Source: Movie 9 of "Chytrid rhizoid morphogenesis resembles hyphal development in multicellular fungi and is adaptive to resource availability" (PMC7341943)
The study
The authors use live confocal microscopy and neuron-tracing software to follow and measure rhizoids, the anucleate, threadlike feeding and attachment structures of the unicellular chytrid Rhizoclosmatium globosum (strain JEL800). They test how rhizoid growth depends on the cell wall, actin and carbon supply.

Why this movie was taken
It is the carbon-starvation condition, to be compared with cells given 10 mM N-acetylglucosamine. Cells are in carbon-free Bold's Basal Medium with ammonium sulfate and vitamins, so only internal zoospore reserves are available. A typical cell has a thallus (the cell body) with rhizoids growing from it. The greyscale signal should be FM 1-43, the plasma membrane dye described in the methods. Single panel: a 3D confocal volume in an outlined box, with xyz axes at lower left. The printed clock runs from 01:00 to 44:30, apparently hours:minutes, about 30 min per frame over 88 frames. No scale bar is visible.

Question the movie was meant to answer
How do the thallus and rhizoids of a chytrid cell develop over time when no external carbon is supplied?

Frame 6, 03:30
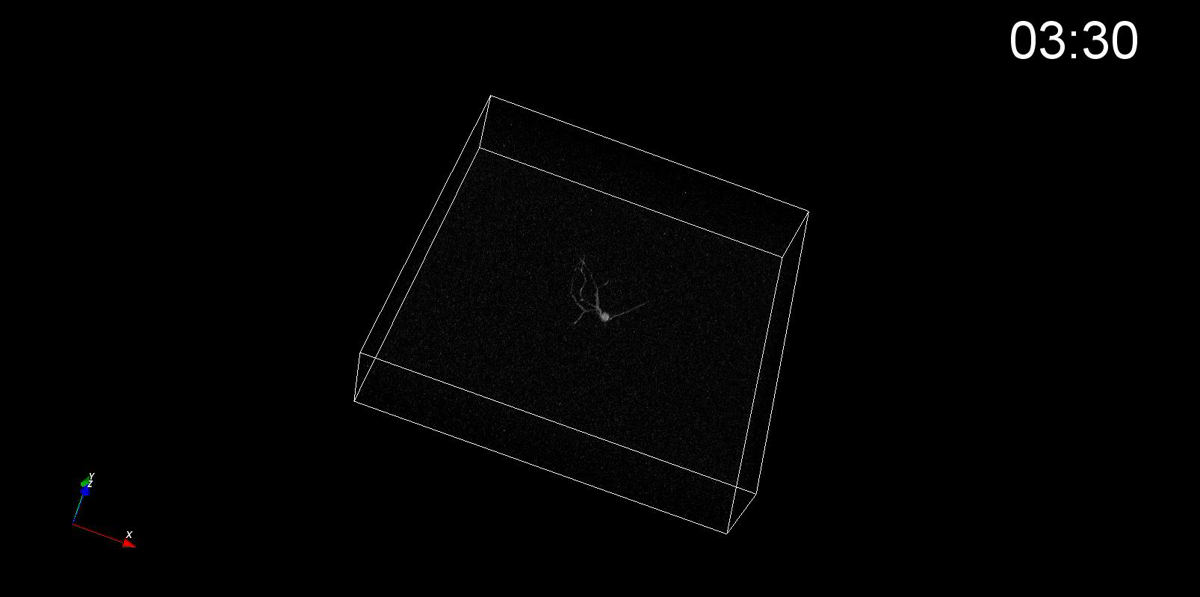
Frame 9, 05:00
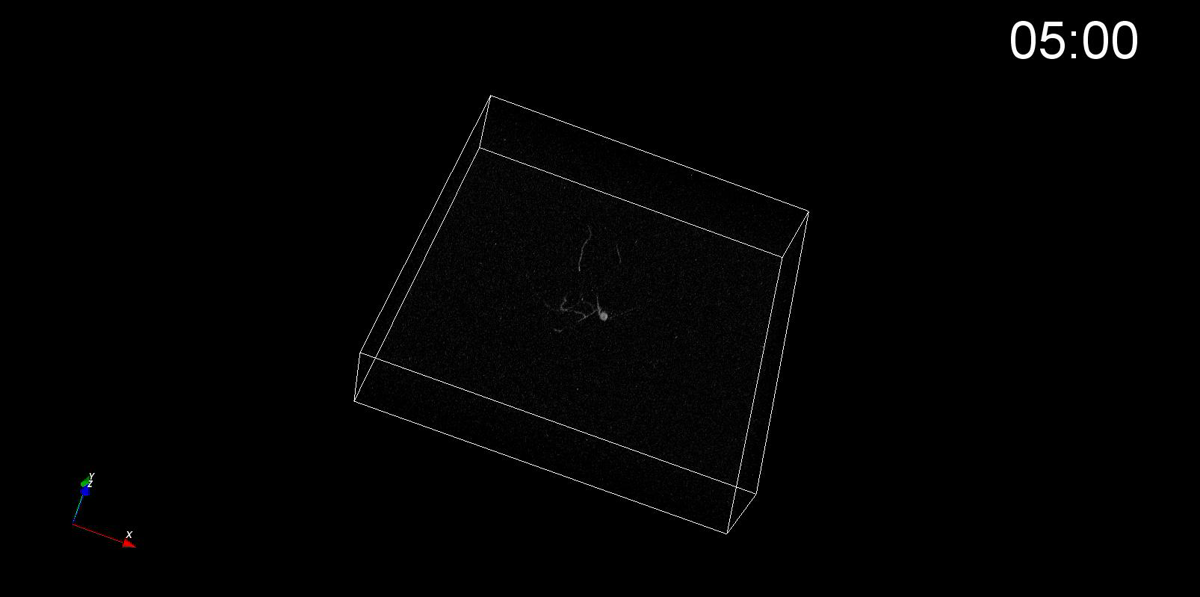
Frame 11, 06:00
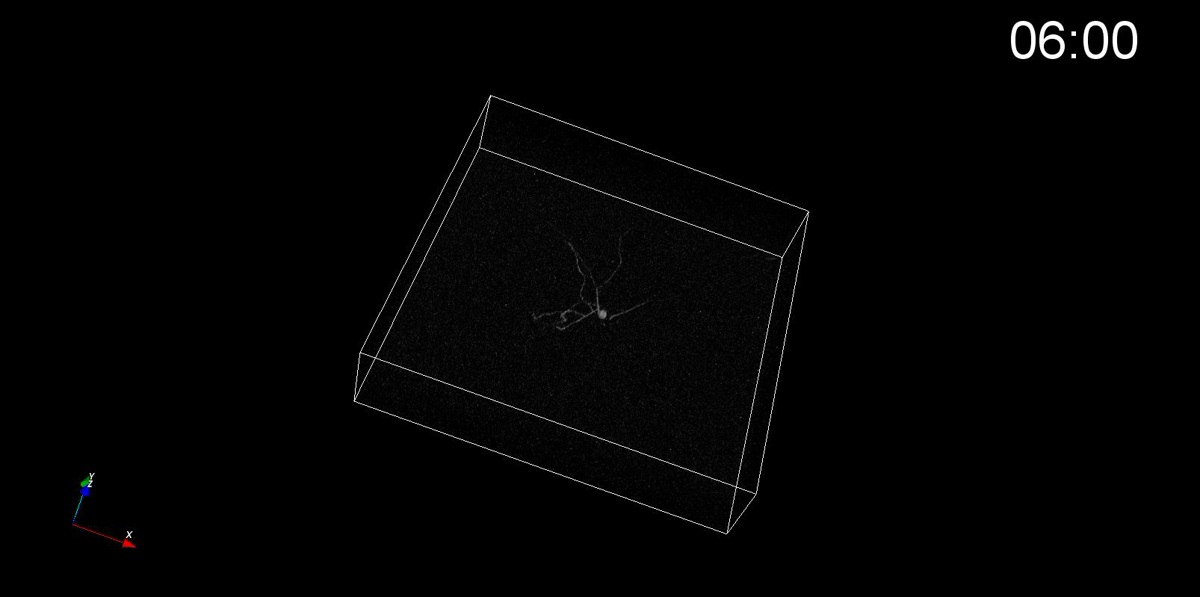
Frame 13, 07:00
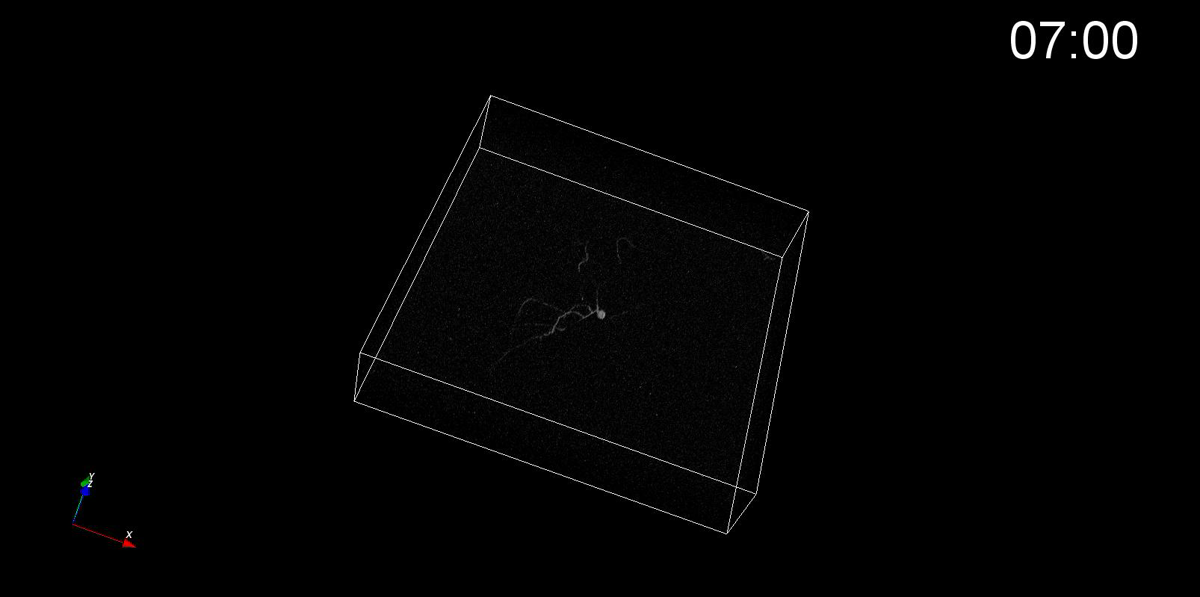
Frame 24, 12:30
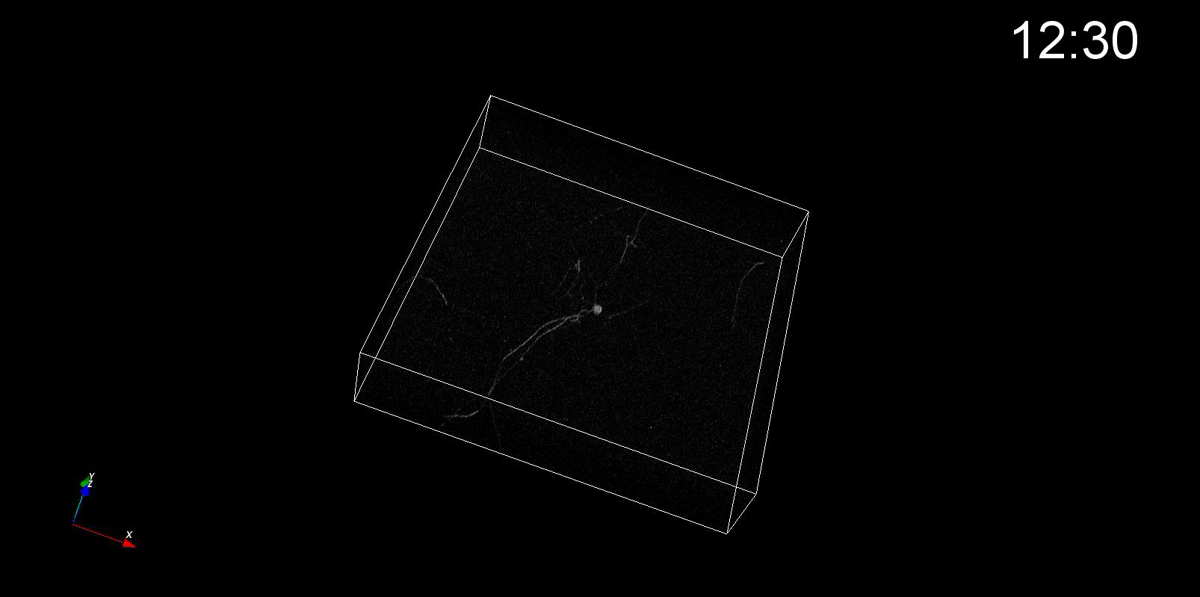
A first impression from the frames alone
The leading growth site switches from the first rhizoid arms to a later basal set. Seen: the two older arms lead until about 05:00, reaching roughly ten body widths. Fine basal strands then outreach them, at about 14 body widths by 07:00 and just over 20 by 08:00, while the older arms gain little apart from one branch. Inference: the starved cell may move its limited vesicle and wall supply from tips that found nothing to new ones, a serial search by an anucleate network. Tips might also stop independently, or the basal arms might simply lie on a better surface.

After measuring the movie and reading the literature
Chytrid feeding threads swap the lead, starved or not
In one starved chytrid cell a lower feeding thread overtook the upper ones at about 7 hours, but two of the three upper threads kept growing to the edge of the picture, and a similar change of leader occurred in 3 of 4 comparison cells, so starvation is not needed for it.

What could not be tested comes first: whether tips compete for supplies. There is one starved time-lapse, no label for vesicles, actin or wall synthesis, and no depth for each tip. What follows is about which threads grew, not why.

A chytrid is a small cell body feeding through threadlike rhizoids without nuclei. The first reader saw two upper arms lead in a cell without carbon, then a basal set overtake them, and suggested that a starved cell moves its supplies to fresh tips.

The overtaking is real at 07:00. The left upper arm leads at 04:30 with 12.6 body widths; a basal strand reaches 14.8 at 07:00 and 20 at 08:00. One hour favours the reader: from 06:00 to 07:00 the two measured upper arms barely change while the basal strand gains about nine widths.

The larger picture does not fit. The right 'older' arm is only a stub at 03:00, when the first basal strand is too. By 07:30 a branch of it has reached the edge of the field, at least 16.5 widths and again longer than the basal strand, so the lead after that cannot be judged. A second upper strand also continues: faint, patchy signal moves outward from 07:30 to 10:00 above empty-field controls, on a course that later joins this cell and measures 22.6 widths. So 2 of 3 upper strands kept growing. The third seems to stall and loops back, but a basal strand stalls as well.

Among comparison cells, 3 of 4 show a new direction exceeding the old leader's best: Movie 8, which is fed, and Movies 1 and 4, whose medium I could not confirm. Movie 2 does not. In Movie 8 the old leader draws level again an hour later. These are distances by direction, so bending adds error; Movie 1 is plain to the eye. One fed cell suffices to show that starvation is not required, but not that it has no effect.

I commit, at about 70%, to uneven tip growth and lateral branching made to look like a lasting switch by the edge of the field. Competition between tips fits the alternation from 06:00 to 07:30 and stays open at about 15%; one-way transfer caused by starvation gets about 7%.

The paper, including Figure 3, gives whole-cell measures, a searching form, lateral branching and growth ending after 14-16 h, but no history of single arms. Branches replacing damaged hyphal tips are known (PMC7138781). What remains new is a modest description.

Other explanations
Competition for a shared supply, with or without food (about 15%). For: from 06:00 to 07:00 upper arms gain almost nothing while B3 gains 269; from 07:00 to 07:30 the right arm gains at least 99 while B3 gains 7. This alternation in one cell is what competition would give, but also what by-eye tracing and strands moving in and out of the volume would give. Against: no total-growth measure, one cell, two intervals.

Starvation-driven one-way transfer from failed tips to new ones (about 7%). For: the 06:00-07:00 interval and the flat left arm. Against: the right arm surges again, the second upper-left strand goes on, and lead changes occur in NAG-fed Movie 8. Not excluded as an effect of degree: there is only one starved cell.

Surface or attachment (about 5% as sole cause; may explain the left arm). For: the left arm bends back (straight distance 325 at 04:30, 124 at 08:30, while traced length is 365 and 403). Against: the right arm in the same region extends.

Display artefact alone (about 3%). For: cropping, fading and dim frames (05:00, 07:00, 08:00). Against: B3 persists well above noise.

Distant strands from neighbours. Possible for the right-edge strand. For the upper-left strand the signal moves outward and later joins this cell's trunk; its early continuity is patchy, so this identity is likely, not certain.

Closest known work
Nearest opened: PMC7341943 (source, read): same species and starvation; long sparse 'searching' rhizoids, lateral branching, suggested apical dominance. What is left as new: only an arm-by-arm description of lead changes.
PMC7138781 (opened, keyword passages): in hyphal fungi, subapical branches act as back-up when the apex is damaged. Same: a branch takes over. Differs: apex cut by laser; hyphae, not rhizoids; not starvation.
PMC8887899 (opened, keyword passages): cell atlas of the same chytrid; rhizoid starts from a germ tube. No arm competition in passages seen.
PMC12115818 (opened, keyword passages): chitin use in the same species; no tip dynamics in passages seen.
PMC4364911 (abstract only, not opened): model of vesicle supply to a single hyphal tip.

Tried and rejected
Kymograph along the later upper-left strand found no continuous distal signal; its shifted controls crossed bright strands, which raised its threshold. It was redone with empty-field controls, where the signal is positive but patchy. Sector distances are sensitive to gaps and bending; apparent changes in Movie 2 and the early ones in Movie 4 were rejected for that reason. The constant 125-unit straight process of Movie 8, present at 01:00, was left out. No micrometre scale is printed. Tip-rate correlation was not attempted: too few tips, several censored by the field edge. Depth was not resolved.

